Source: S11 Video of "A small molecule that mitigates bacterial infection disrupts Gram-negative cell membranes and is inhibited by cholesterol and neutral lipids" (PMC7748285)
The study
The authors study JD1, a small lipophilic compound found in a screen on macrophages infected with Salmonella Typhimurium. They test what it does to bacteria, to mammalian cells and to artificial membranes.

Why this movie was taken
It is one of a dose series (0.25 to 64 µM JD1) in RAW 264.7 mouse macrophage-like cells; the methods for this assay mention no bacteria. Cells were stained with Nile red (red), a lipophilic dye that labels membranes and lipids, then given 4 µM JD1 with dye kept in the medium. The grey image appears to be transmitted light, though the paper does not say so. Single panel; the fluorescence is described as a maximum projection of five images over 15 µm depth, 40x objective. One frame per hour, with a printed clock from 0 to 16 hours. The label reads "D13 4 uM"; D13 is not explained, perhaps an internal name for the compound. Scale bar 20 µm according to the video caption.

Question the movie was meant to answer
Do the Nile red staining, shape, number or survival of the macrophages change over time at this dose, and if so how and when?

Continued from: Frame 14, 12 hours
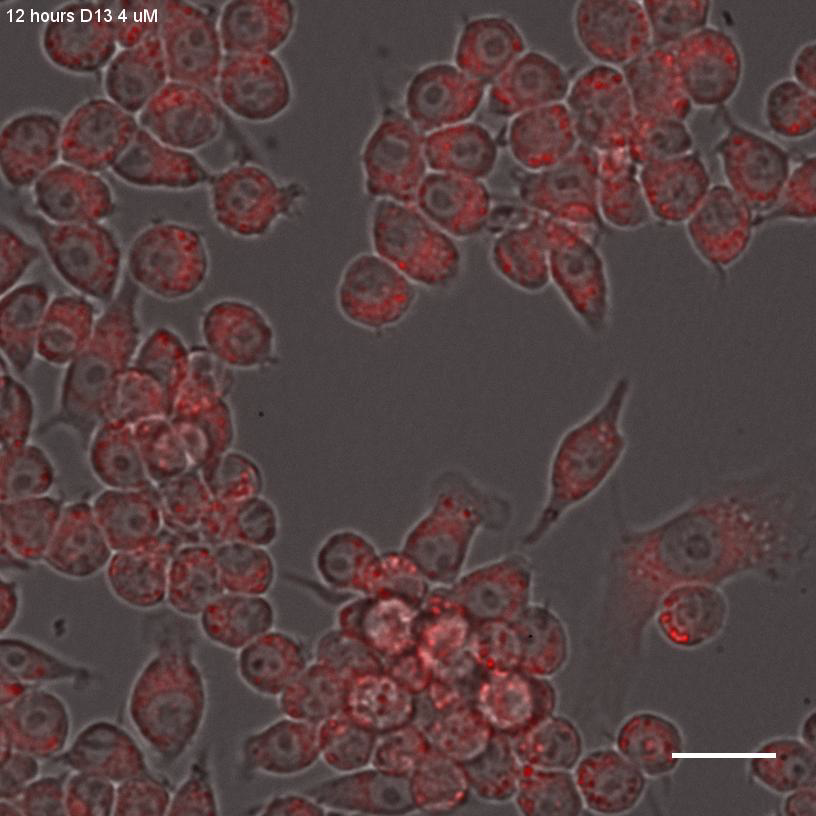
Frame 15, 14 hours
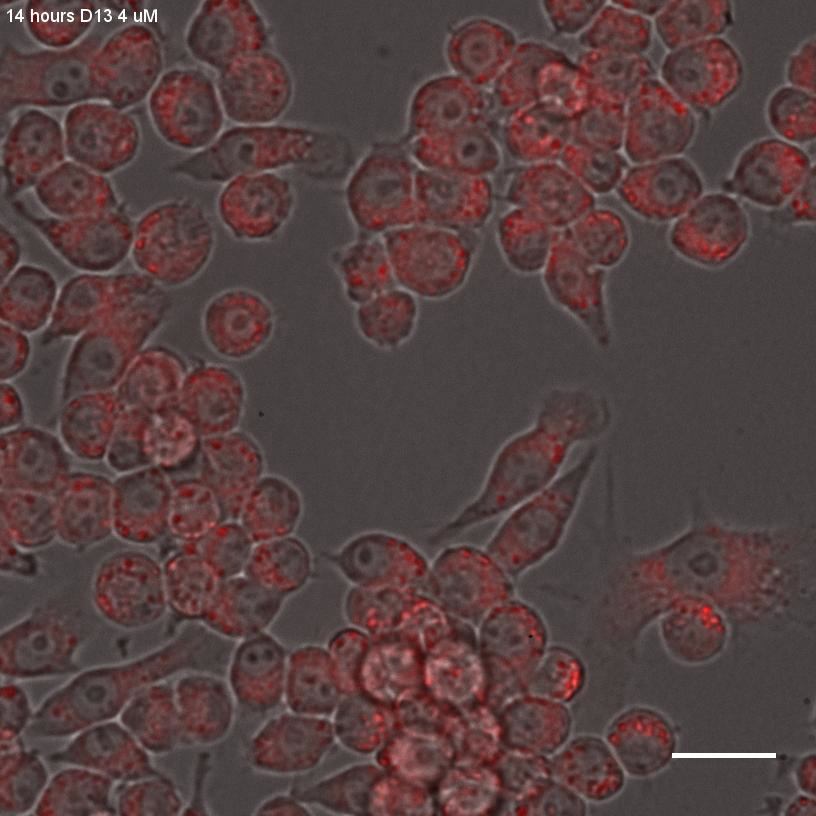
The macrophages are still migrating, dividing and stacking at 14 hours, so 4 µM JD1 still has no visible general toxicity. The cell that had pushed a lamella from the mound's upper edge has probably crawled out, about 20 µm, behind a broad, thin front with a tapering tail, as actin-driven protrusion and rear retraction would produce. Beside it, a second elongated cell is probably the former forked daughter, drawn down to touch the mound, though the pair could have been confused between frames.

The lone round cell below the upper group has given way to two smaller ones, probably daughters. It had been followed undivided since the start, growing from about 11 to 14 µm across, so it passed through a long growth phase in JD1 and still divided. One daughter has a knobbly outline, which fits post-mitotic blebbing or early injury. About five or six refractile bodies remain on the mound.

The large spread cell has drawn in its trailing sheet but hardly advanced, and its round neighbour's Nile red spots have gathered on the opposite side. One small mound-edge cell has an intense Nile red crescent, possibly clustered lipid droplets; staining elsewhere remains punctate and no brighter than at 12 hours.

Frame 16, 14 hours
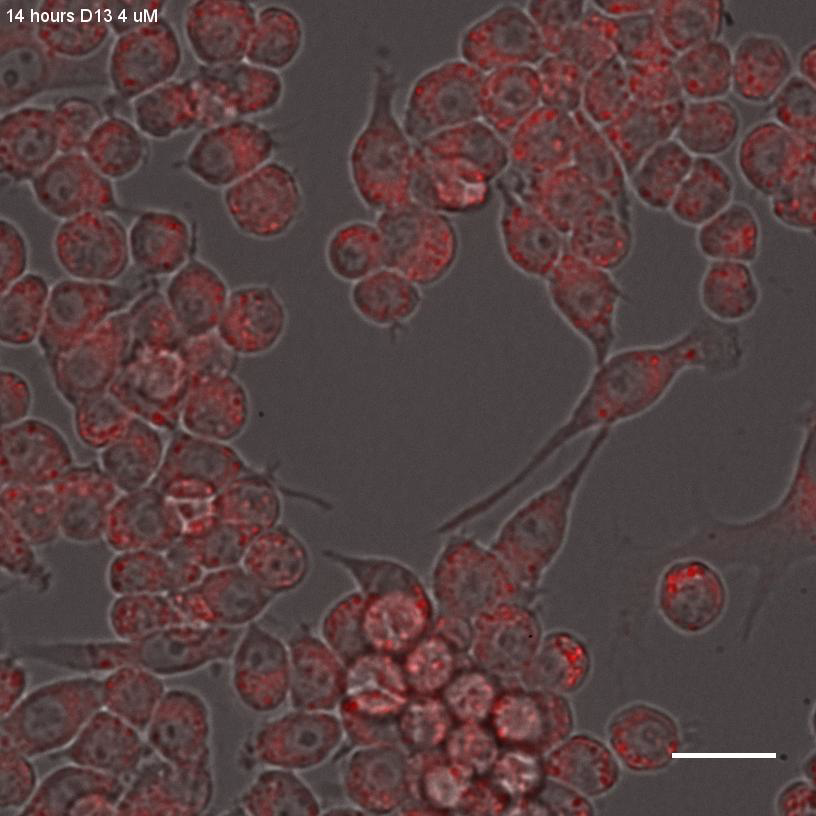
The macrophages are still dividing and crawling fast late in 4 µM JD1, so the compound has not exhausted their growth or motility. In the upper right group, two cells about 15 µm across have each given way to a pair of about 10–11 µm, probably daughters. The knobbly cell below the upper group is now smooth, which favours post-mitotic blebbing over injury.

The cell that left the mound has carried its nucleus about 25 µm further behind a ruffled front, but its tail tip has stayed put, stretching the cell to nearly 70 µm. Its rear adhesions have not released, so I overstated rear retraction earlier. The large spread cell has moved mostly out of view, leaving its round neighbour intact and alone.

The mound now carries about nine refractile bodies. Several show a bright cleft, either between new daughters or from overlap. Nile red-rich clusters persist in a few cells, probably lipid droplets, and the population stays punctate without further brightening.

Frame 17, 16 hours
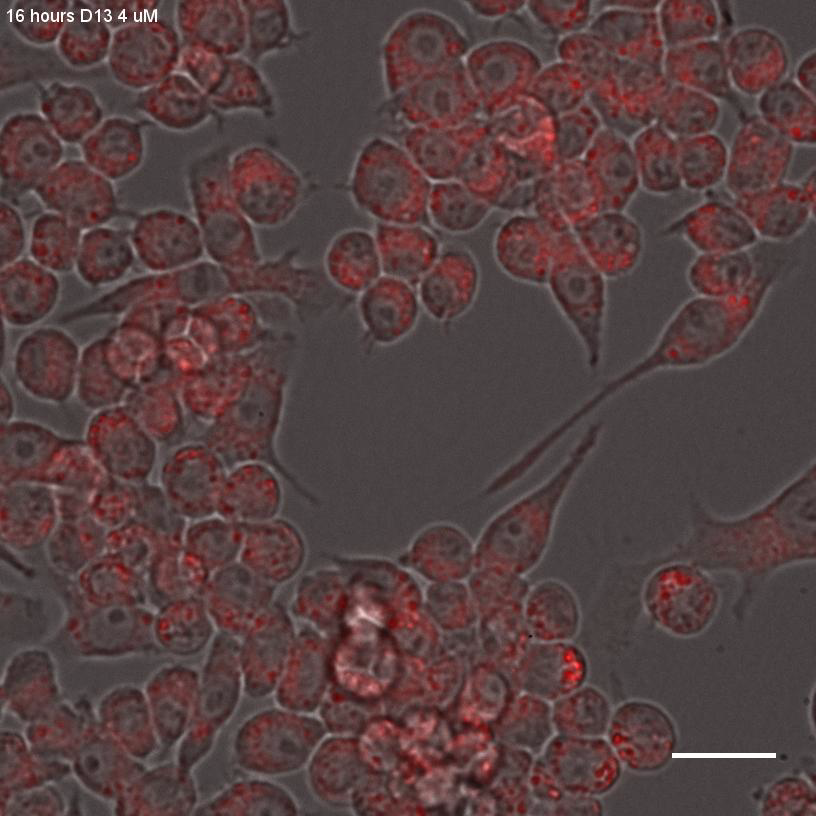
The macrophages end the 16 hours still crawling and probably dividing, so 4 µM JD1 shows no visible general toxicity in this field. The cell that left the mound has now freed its rear adhesions: its tail tip, fixed last time, has advanced about 12 µm while its nucleus moved about 17 µm and its front met the upper right group. The earlier anchoring was therefore a delay in release, not a failure. Below the upper group, a cell about 15 µm across has given way to two of about 11 µm, probably daughters. Left-hand cells have spread broad, ruffled margins.

The mound has partly flattened again, leaving one large raised body and a refractile clump at its lower end, whose cells overlap too much to judge.

Nile red-rich spots remain in the mound-edge cells and the round neighbour, probably as lipid droplets or lipid-filled lysosomes. The population holds about one spot per 100 µm² of cell, against almost none at the start. Cells at 0.25 and 0.5 µM end almost free of spots and cells at 8 µM have about twice as many, so JD1 dose, rather than time in dye, is the likely cause, though this rests on one field per dose.

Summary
RAW 264.7 macrophages balance growth, adhesion and crawling, and in 4 µM JD1 they keep all three going. At 0 hours most are round, with Nile red spread fairly evenly through a membrane-rich cytoplasm around a dim nucleus. By 4 hours, groups gain cells as enlarged members are replaced by touching pairs, and a two-lobed division appears near 6 hours. The lone cell, spread at 4 hours, rounds up by 6, becomes two by about 8, and its daughters are re-spreading by 10.

Growing groups meet and crowd. The lower mound stacks and partly flattens repeatedly from about 10 hours, probably through division, cohesion and contraction. Other macrophages extend flat lamellae, and by 16 hours one has probably crawled out, dragging a long tail that released late.

Nile red dims by about 18% in the first hour, as it does at the other doses compared. It then climbs by about a fifth, back to its starting level by 10 hours, and drifts down a little. Meanwhile it changes from diffuse to punctate: spots multiply from about 6 hours and level off from about 10, probably because lipid collects in droplets or endolysosomes.

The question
Largely answered. At 4 µM JD1 the macrophages become more numerous, perhaps doubling: stained area grows about 1.7-fold, against 1.9-fold at 0.25 µM and 1.7-fold at 8 µM. Survival looks good: outlines stay intact, without widespread blebbing, swelling or loss. At 64 µM, by contrast, cells balloon into pale ghosts around shrunken bodies within the first few hours. Shape diversifies, with more spread and elongated cells by 12 and 16 hours, alongside reversible piling, which also occurs at 0.25 µM.

Staining does change. At 0.25 µM Nile red keeps fading, by about 14% after the first hour, and spots are absent at the end. At 4 µM it recovers and reaches about one spot per 100 µm² of cell; at 8 µM, about two. The change is therefore probably due to JD1, at a dose that does not stop growth. This rests on one field per dose, the Nile red series has no vehicle movie, and there is no death marker; the refractile clump at 16 hours could hide dying cells.

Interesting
1. Lipid staining is redistributed without visible toxicity. Spots are nearly absent at 0.25–0.5 µM, rare at 2 µM and common at 4–8 µM, and uneven between cells: the mound-edge cells and the large spread cell's round neighbour carry most at 12–16 hours. Nile red binds neutral and polar lipids [PMC7664898], so these could be droplets, phospholipid-filled lysosomes or eaten debris. I am confident of the change, not its identity. BODIPY 493/503, perilipin-2 and LysoTracker, with vehicle and dye-free arms, would separate these.

2. Mounds form and partly flatten. Reversibility, and similar mounds at 0.25 µM, suggest crowding and contractility rather than a drug effect; fairly sure. Confocal stacks with a death dye and a nuclear marker, plus low-dose blebbistatin and matched density, would test it.

3. Growth and division proceed on an ordinary-looking schedule. One round cell grew from about 11 to 14 µm over some 13 hours before dividing, and the lone cell went from a streaky, probably mitotic centre to two daughters within about an hour. Two cells cannot exclude modest slowing; low confidence. Imaging H2B-GFP cells every 3–5 minutes across doses would measure cycle and mitotic duration.

